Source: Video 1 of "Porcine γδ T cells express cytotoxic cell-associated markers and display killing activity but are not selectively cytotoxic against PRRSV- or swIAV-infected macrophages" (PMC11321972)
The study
The authors purify γδ T cells from the blood of healthy 7-week-old commercial pigs, culture them with lung alveolar macrophages from the same animal, and examine the γδ T cells' markers and how they act on the macrophages, mock-treated or exposed to virus.

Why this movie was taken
It follows the co-culture at single-cell level, alongside flow cytometry assays. γδ T cells carry the tracking dye CFSE (green); macrophages are unstained and seen in brightfield. To-Pro-3 in the medium (red) labels cells of either type whose plasma membrane is compromised; green and red overlap looks yellow to orange. The macrophages are probably rested and untreated (no virus), as in the matching figure; five γδ T cells were plated per macrophage. Widefield, 63x oil objective, 37°C, one image every 3 min for up to 4 h; the span of this clip is not stated. One panel; the white box probably marks a region of interest. Scale bar 10 µm.

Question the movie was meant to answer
How do γδ T cells and macrophages behave around each other, and which cells, if any, lose membrane integrity, when and in what circumstances?

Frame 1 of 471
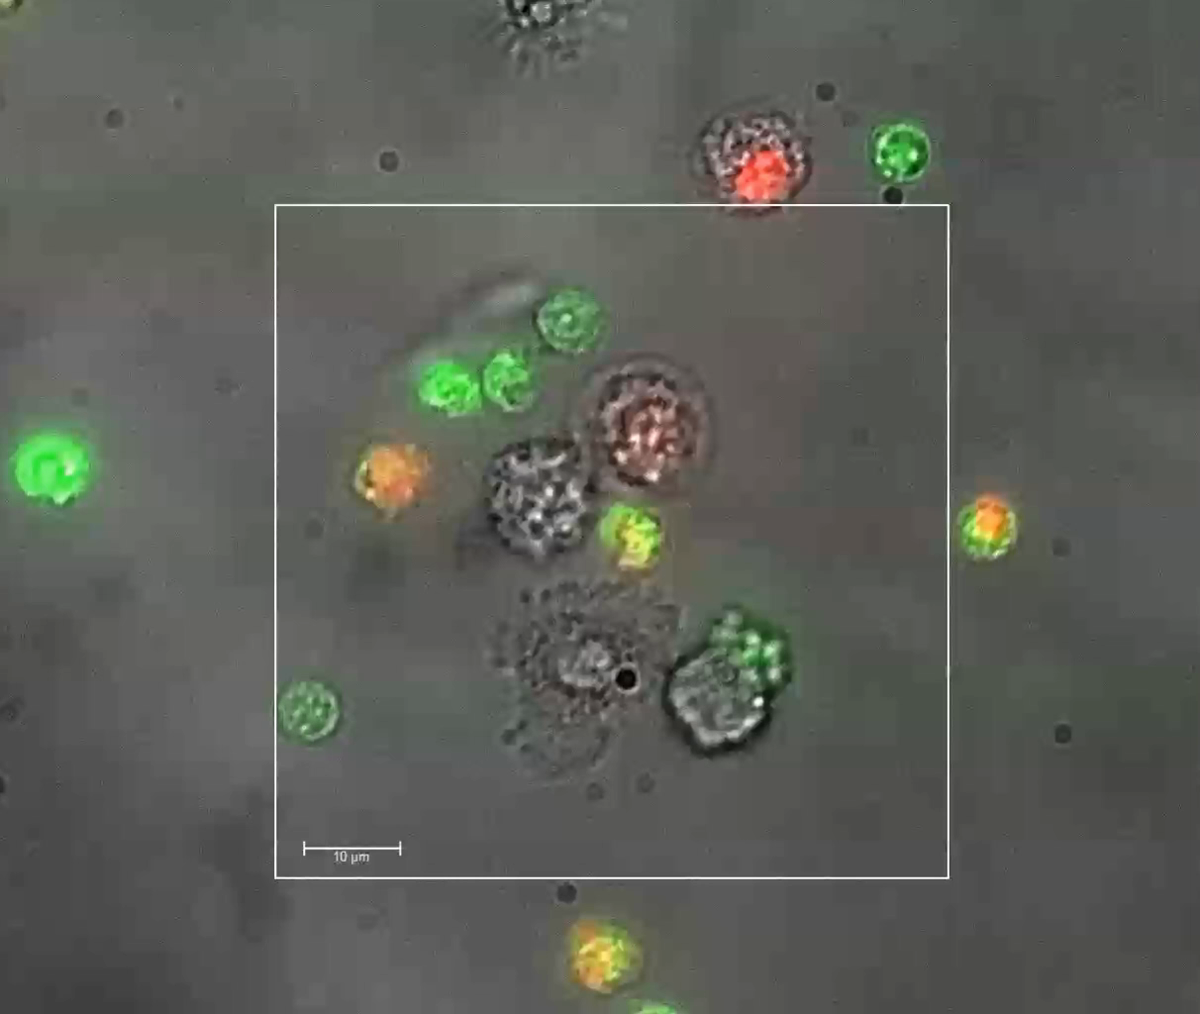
Two immune cell types from the same pig share this dish. The lung alveolar macrophages are adherent phagocytes that clear microbes and dying cells. The γδ T cells, abundant in young pigs' blood, can in other settings kill targets through perforin and granzymes or death receptors, and signal with cytokines. The experiment asks whether contact between them leads to loss of membrane integrity, and in which partner. To-Pro-3 reports this because it is excluded by intact membranes but binds nucleic acids once inside.

The culture already mixes living and dying cells. Round, CFSE-loaded γδ T cells about 7 µm across lie singly or in a loose group beside larger, granular macrophages, one of them flattened and well spread. Several γδ T cells already carry To-Pro-3, including one touching the central macrophages. One macrophage outside the box has a compact To-Pro-3 signal, probably its nucleus, while another inside is only faintly labelled. These deaths preceded the movie, so handling or culture stress could explain them as well as cell contact.

Against the lower-right macrophage, CFSE sits in a cluster of small beads without evident To-Pro-3. This could be a blebbing, probably apoptotic γδ T cell with its membrane still closed, or one being engulfed; a single frame cannot separate these.

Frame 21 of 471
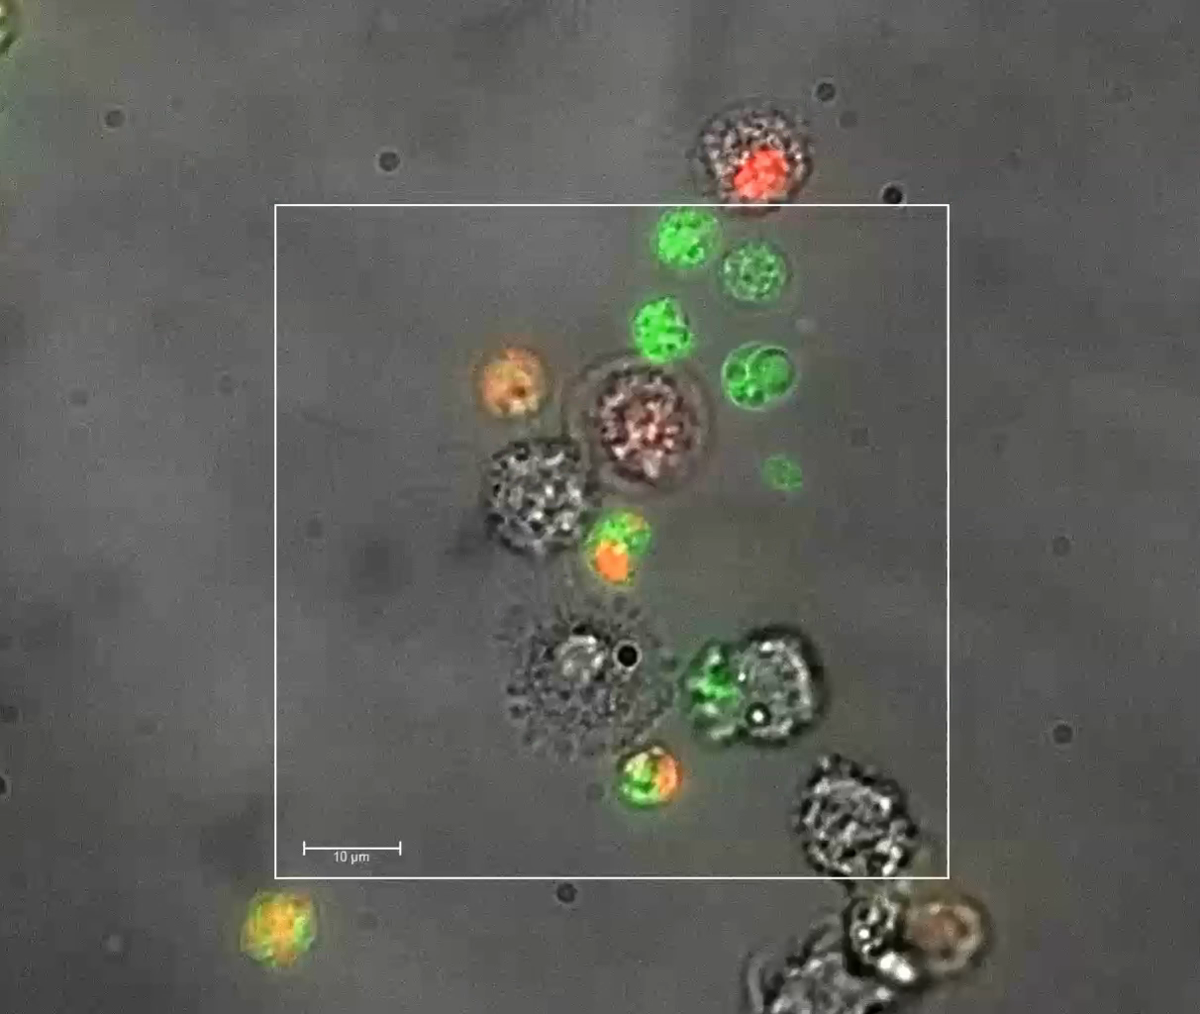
The γδ T cells and some macrophages are still loosely attached, so the culture rearranges faster than anything dies. Several intact γδ T cells now lie above and beside the faintly To-Pro-3-labelled macrophage, after briefly forming an arc around it. They stay round, without a leading edge or tail, and a clump of bright macrophages swept through too, carrying with it a rounded To-Pro-3-positive body of T cell size with a trace of CFSE, probably a dead T cell. Drift therefore explains these encounters at least as well as directed crawling. It also shows that not all macrophages are firmly adherent.

The spread macrophage has drawn in its lower lobe and refolded its margin, suggesting a live, active cytoskeleton. The beaded CFSE material turned with its macrophage from one flank to the other, so it is physically held, fitting tethering or engulfment; it still excludes To-Pro-3.

No tracked macrophage newly takes up To-Pro-3. In γδ T cells beside the macrophages, the dye now forms compact masses, probably condensed nuclei, but drift prevents certain identification of each cell.

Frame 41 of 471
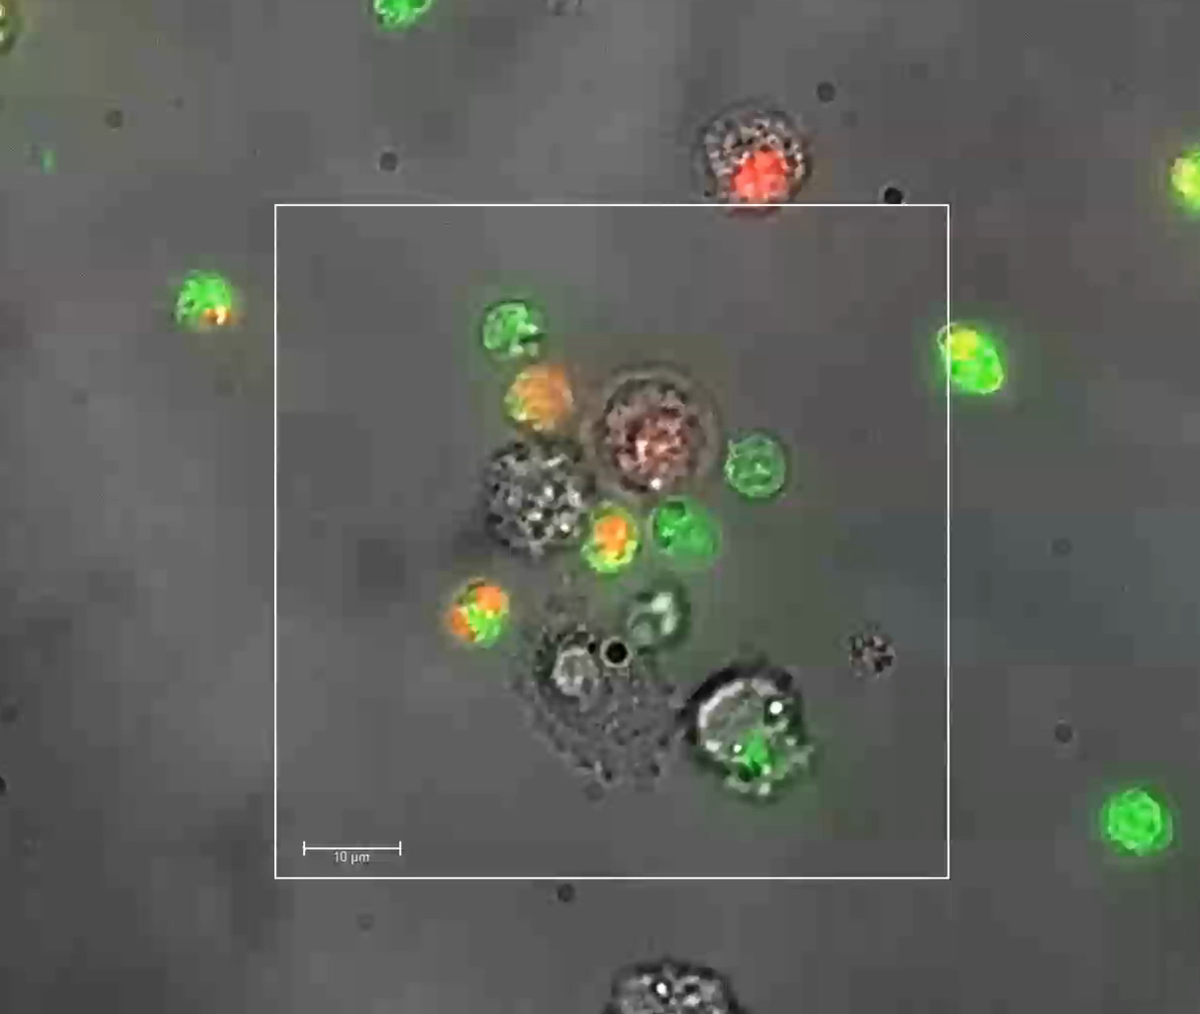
Dead γδ T cells stay beside macrophages while intact ones come and go. The To-Pro-3-positive T cell wedged among the central macrophages stays in place, and another upper-left one moves into near contact with them. This may be early phagocyte recognition of dying cells, or simply stickiness. Only about two new images fall in this interval, probably 6 min, so the intact round T cells shift too far between them to be followed or called motile. One with a large, smooth-edged round compartment, possibly a swelling bleb, still excludes To-Pro-3.

The beaded CFSE material and a bright inclusion in its macrophage change position together, so the pair rotates as one unit. The CFSE now overlaps the macrophage's lower part, which strengthens the case for firm attachment or partial engulfment, though widefield cannot show closure.

The spread macrophage extends a lobe and shifts toward that neighbour, so it remains active. No tracked macrophage newly admits To-Pro-3 despite T-cell contact, and several T cells entering the field arrive already labelled.

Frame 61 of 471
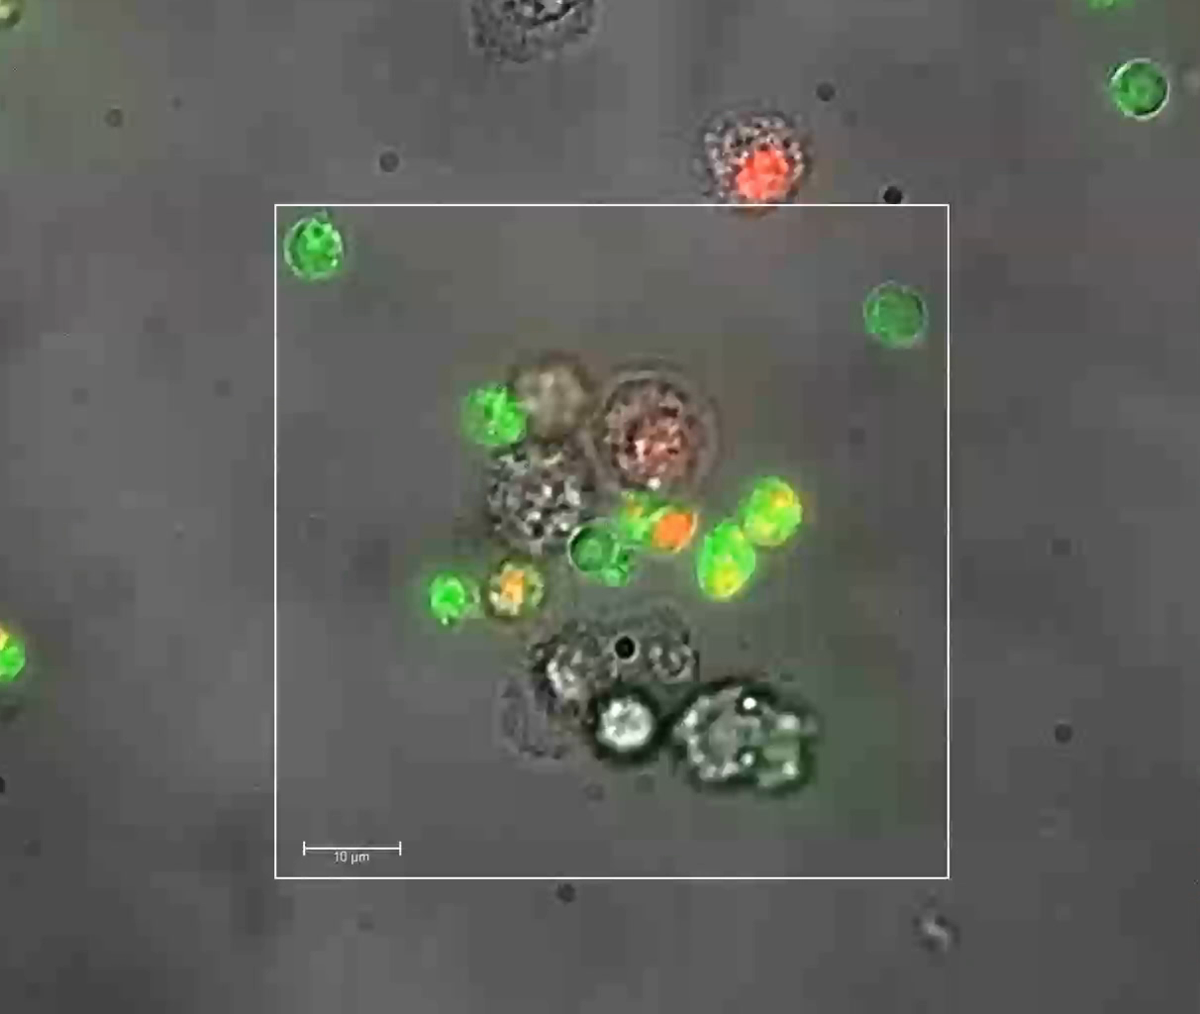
The dying γδ T cells continue to break down while the macrophages they touch keep their membranes intact. The To-Pro-3-positive T cell between the two central macrophages first shows its compact nuclear mass at one edge of its CFSE-filled body, then drawn out beyond most of it. That fits late apoptotic fragmentation, although overlapping cells could look similar. Two T cells with patchy To-Pro-3 join this group, probably the labelled ones that approached from outside, so their damage preceded contact here. The upper-left dead T cell stays bright in the first new image; in the second, a pale, blurred body with weak To-Pro-3 and CFSE occupies the same spot. It is probably the same cell lifting out of focus, so its hold on the macrophages looks loose.

CFSE on the lower-right macrophage fades and spreads as that cell reshapes. Engulfment with acidification could dim this pH-sensitive dye, but leakage, detachment or defocus are equally possible. The spread macrophage retracts, then extends a thin lamella on its opposite side: it remains active. The To-Pro-3 signal in the two labelled macrophages is unchanged, and no other tracked macrophage gains it.

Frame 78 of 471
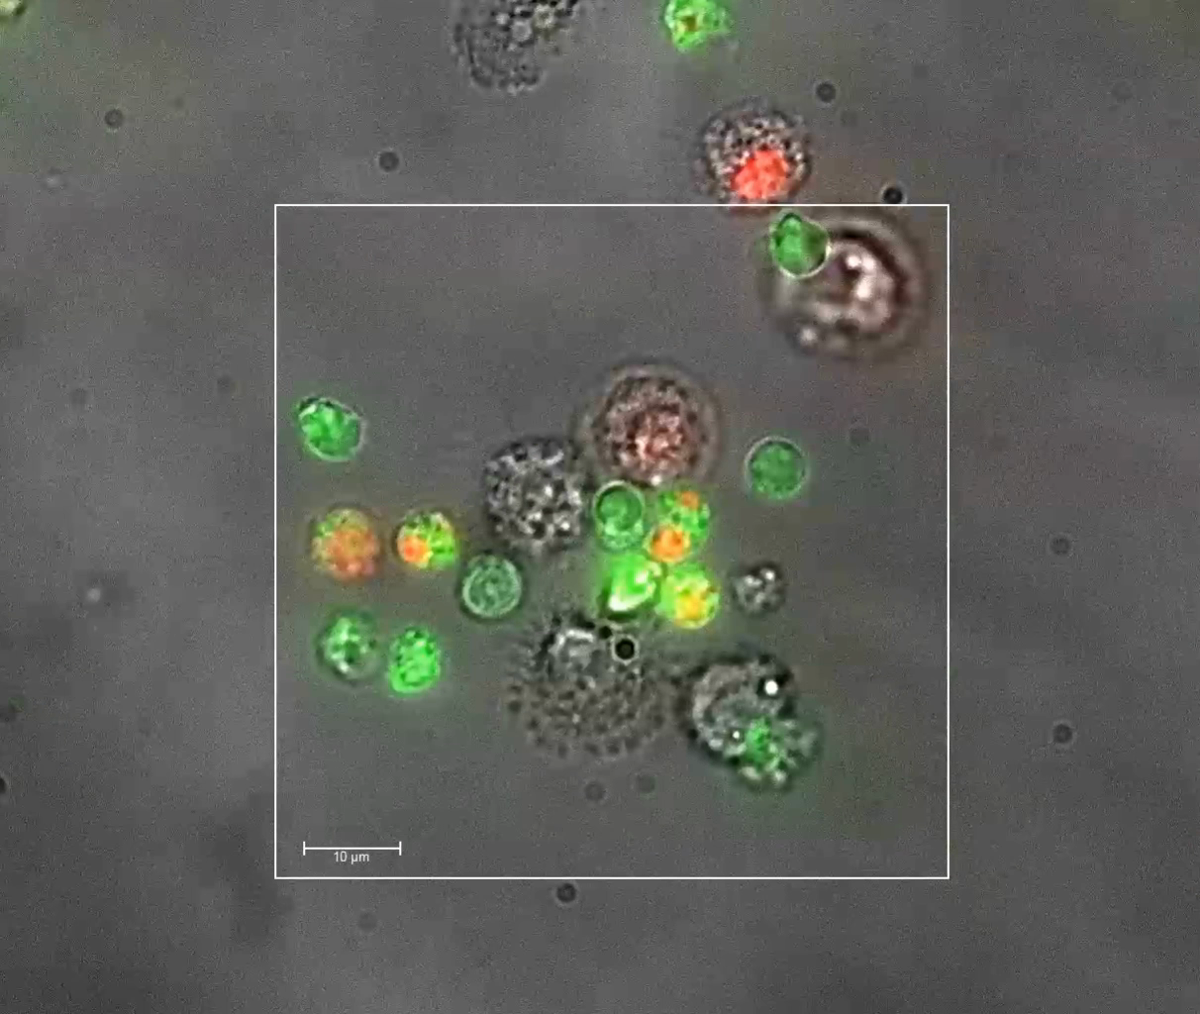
The macrophages keep reshaping and holding T cell material, while their membranes stay as tight as before. The CFSE on the lower-right macrophage is again bright, sharp and beaded along its lower flank, so its earlier fading was probably defocus rather than acid quenching or leakage. This favours persistent tethering or partial engulfment; the beads still lack evident To-Pro-3. The spread macrophage has flattened into a broader, granular disc, consistent with active adhesion.

Between the central macrophages, To-Pro-3 forms two compact masses in CFSE-bearing material, either a fragmented nucleus or two neighbouring dead cells. An intact round T cell lies against them, and a brighter, tapered one abuts the spread macrophage; the taper could be deformation or overlap. The pair at upper left has gone, so that contact was transient.

A large, defocused macrophage with a faint To-Pro-3 tint has arrived beside an unlabelled T cell. Its earlier state is unknown, so contact cannot be blamed. No tracked macrophage newly admits the dye.

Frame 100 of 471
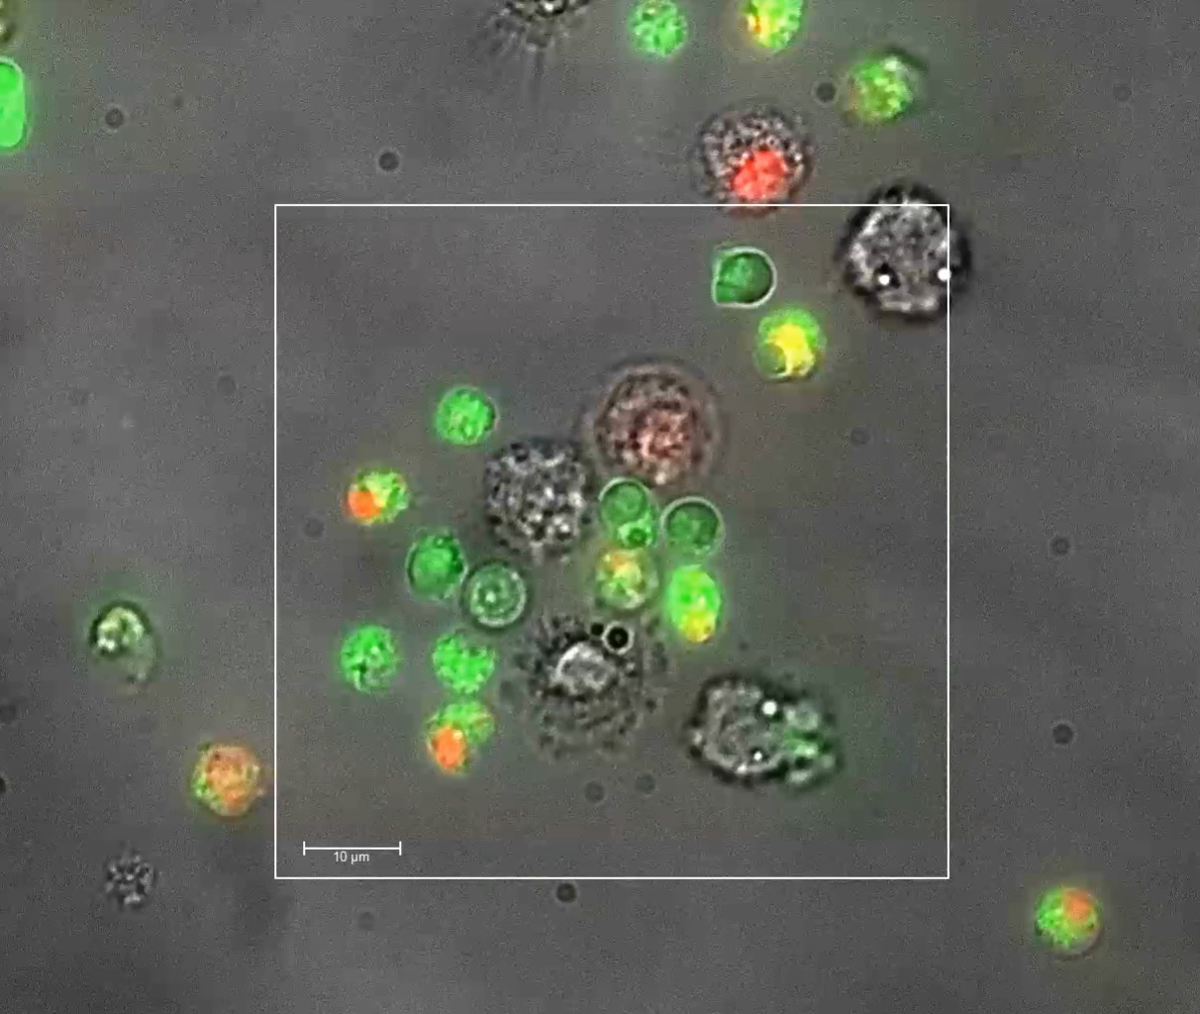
The central macrophages are not firmly holding the dead γδ T cells. The To-Pro-3-positive bodies between them first give way to intact cells, and then a different-looking cell with patchy To-Pro-3 settles there, while another with the dye at one end lies alongside. This corrects my earlier reading of stable retention. With only about two new images, I cannot tell these arrivals from older cells that moved or admitted dye in place.

One ring-like γδ T cell barely moves below the left central macrophage, and neither partner admits To-Pro-3, so sustained proximity here is not promptly lethal. A neighbouring T cell has a second CFSE-bearing lobe, perhaps a bleb or an overlapping cell, still without dye.

The macrophage at the upper edge draws back, leaving fine radial processes, probably retraction fibres, while the spread macrophage redistributes around a prominent centre. The lower-right macrophage still carries CFSE beads, now dimmer and on its far flank. The faintly To-Pro-3-tinted visitor drifts past and leaves; the unlabelled macrophage later near its old position is probably another cell.

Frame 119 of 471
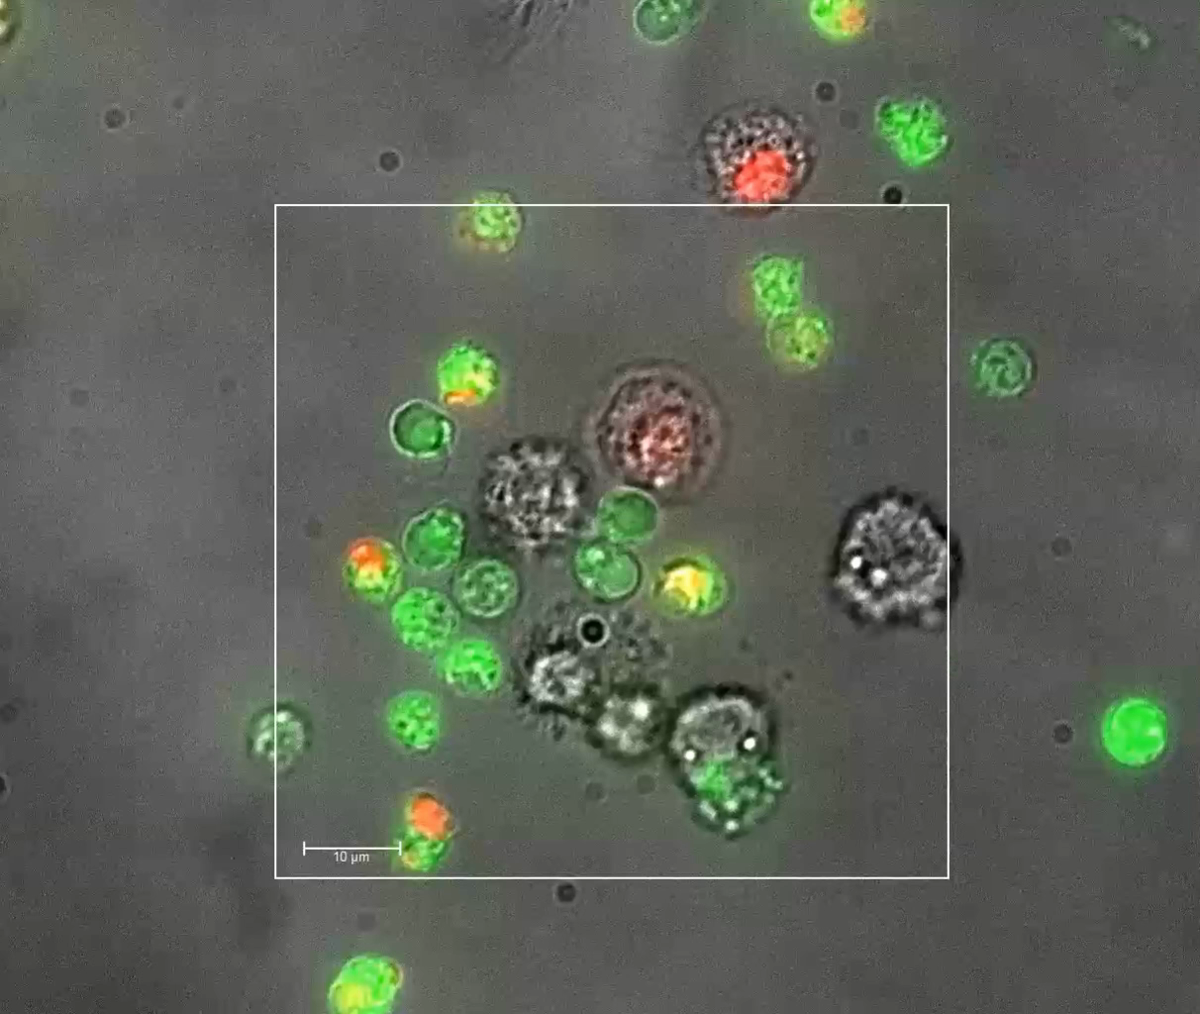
The γδ T cells gather around the central macrophages without either partner newly losing membrane integrity. Two intact T cells now occupy the gap below the faintly To-Pro-3-labelled macrophage and remain close together in both new images, while dead T cells beside them change position or leave. The ring-like T cell keeps its place under the left macrophage, and intact neighbours pack around it. Adhesion could hold them, but settling or crowding would look similar.

The lower-right macrophage turns and shifts toward the spread one, carrying CFSE beads that now fill its lower pole within a nearly continuous outline. This strengthens the case for engulfment, though tethered material remains possible. A small, pale granular body, with little CFSE, comes to lie between these two macrophages; it could be the bright, refractile body seen just before, or a new arrival.

A macrophage with bright inclusions probably drifted some 30 µm along the right side, too abruptly for ordinary crawling. To-Pro-3 in the two labelled macrophages is unchanged.

